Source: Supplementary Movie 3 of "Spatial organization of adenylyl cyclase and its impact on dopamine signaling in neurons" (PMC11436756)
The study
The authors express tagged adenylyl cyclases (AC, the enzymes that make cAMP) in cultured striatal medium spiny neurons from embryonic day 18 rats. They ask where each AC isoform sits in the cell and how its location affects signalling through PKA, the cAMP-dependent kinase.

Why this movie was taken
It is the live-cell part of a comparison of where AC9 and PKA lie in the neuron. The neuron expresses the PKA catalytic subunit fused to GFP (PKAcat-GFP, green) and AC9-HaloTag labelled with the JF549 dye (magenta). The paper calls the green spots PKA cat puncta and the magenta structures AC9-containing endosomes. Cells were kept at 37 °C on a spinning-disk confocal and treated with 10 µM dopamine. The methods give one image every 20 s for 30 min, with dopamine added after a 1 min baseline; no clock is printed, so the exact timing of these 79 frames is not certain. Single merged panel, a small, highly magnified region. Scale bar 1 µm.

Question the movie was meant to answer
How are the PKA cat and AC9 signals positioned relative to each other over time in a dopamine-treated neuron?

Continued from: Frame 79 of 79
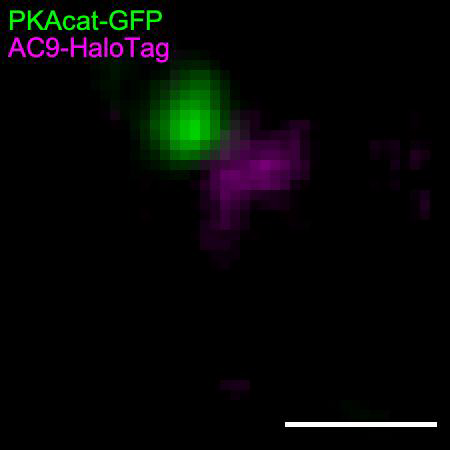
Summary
This neuron holds AC9, which makes cAMP, on mobile, shape-changing endosomes. PKA's catalytic subunit, which cAMP frees from its regulatory subunits, forms a half-micron cluster beside one of them, possibly a Golgi-associated store like those seen in fixed neurons of this study. Assuming 20 s per frame (about 26 min in all), the cluster first abuts the brightest AC9 membrane. By frame 8 (about 2 min) it flanks a dimmer lobe, and by frame 15 (about 5 min) the brightest endosome has left. Cluster and lobe then stay paired, both ending about a micron from their frame 8 positions. Other AC9 endosomes come and go, including a large one around frames 44–50 (about 14–16 min), without gaining a bright cluster. PKAcat is brightest at frames 5–22, weakens from about frame 29, is mostly diffuse at frames 37–61, flickers at frames 62–70 and is compact and bright again by frames 74–79. Dopamine was probably present from about frame 4, so lasting dispersal of this cluster is not seen. Focus changes probably explain much of the fading; kinase activity was not measured.

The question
PKAcat and AC9 are persistent neighbours, not one merged structure. Their centres stay mostly 0.5–0.65 µm apart, with mixing largely confined to the shared border (frames 8, 34, 47 and 79). They step together: cluster and lobe steps correlate at about 0.6–0.75 from frame 5 on, against 0.2–0.3 between the cluster and other AC9 bodies, which argues against uniform drift alone, as does the compartment that diverges at frames 16–23. The answer is partial. The movie clearly shows sustained adjacency for one pair, though the lobe's identity is less secure during dim frames, such as 43 and 61. Blur and one optical plane cannot prove contact. With one region, an uncertain baseline and no untreated control, the movie cannot show that dopamine causes or maintains the pairing, or that PKA responds to AC9's cAMP.

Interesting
First, pairing is selective: the AC9-richest endosome at frames 44–50 lacks a bright cluster, although the cluster abutted the brightest membrane at the start. Endosome identity or an anchoring protein may matter more than AC9 amount. AKAP9 is a candidate, since its Yotiao form holds AC9 and PKA together in heart and its longer forms occur at the Golgi (PMC6770663). Confidence is moderate, from one cluster. Rab5, Rab7, Rab11 and Golgi markers, or AKAP disruption, would test it.

Second, PKAcat pivots around its lobe, its bearing changing by about 60° after frame 15 while the spacing changes little (for example frames 46–47), suggesting a flexible tether. Confidence is low to moderate, because crowding or flow could do this. Fast volumetric or super-resolution tracking, compared with randomised pairs, plus correlative electron microscopy would test it.

Third, timing argues against bulk release. In other neurons of this study given dopamine after 1 min, a PKA activity sensor rises from about 2 min and is near its maximum by 4 min; at the matching frames here (about 7–13) the cluster is compact and bright. It later fades to a remnant (frame 61) and recovers, fitfully, over the next dozen frames, which excludes bleaching as the sole cause. Norepinephrine does free catalytic subunits in hippocampal neurons (PMC11542917), so partial release and recapture is possible, but defocus is likelier and confidence is low. Z-stacks with a labelled regulatory subunit and a cAMP or PKA sensor, with and without dopamine, would separate these.

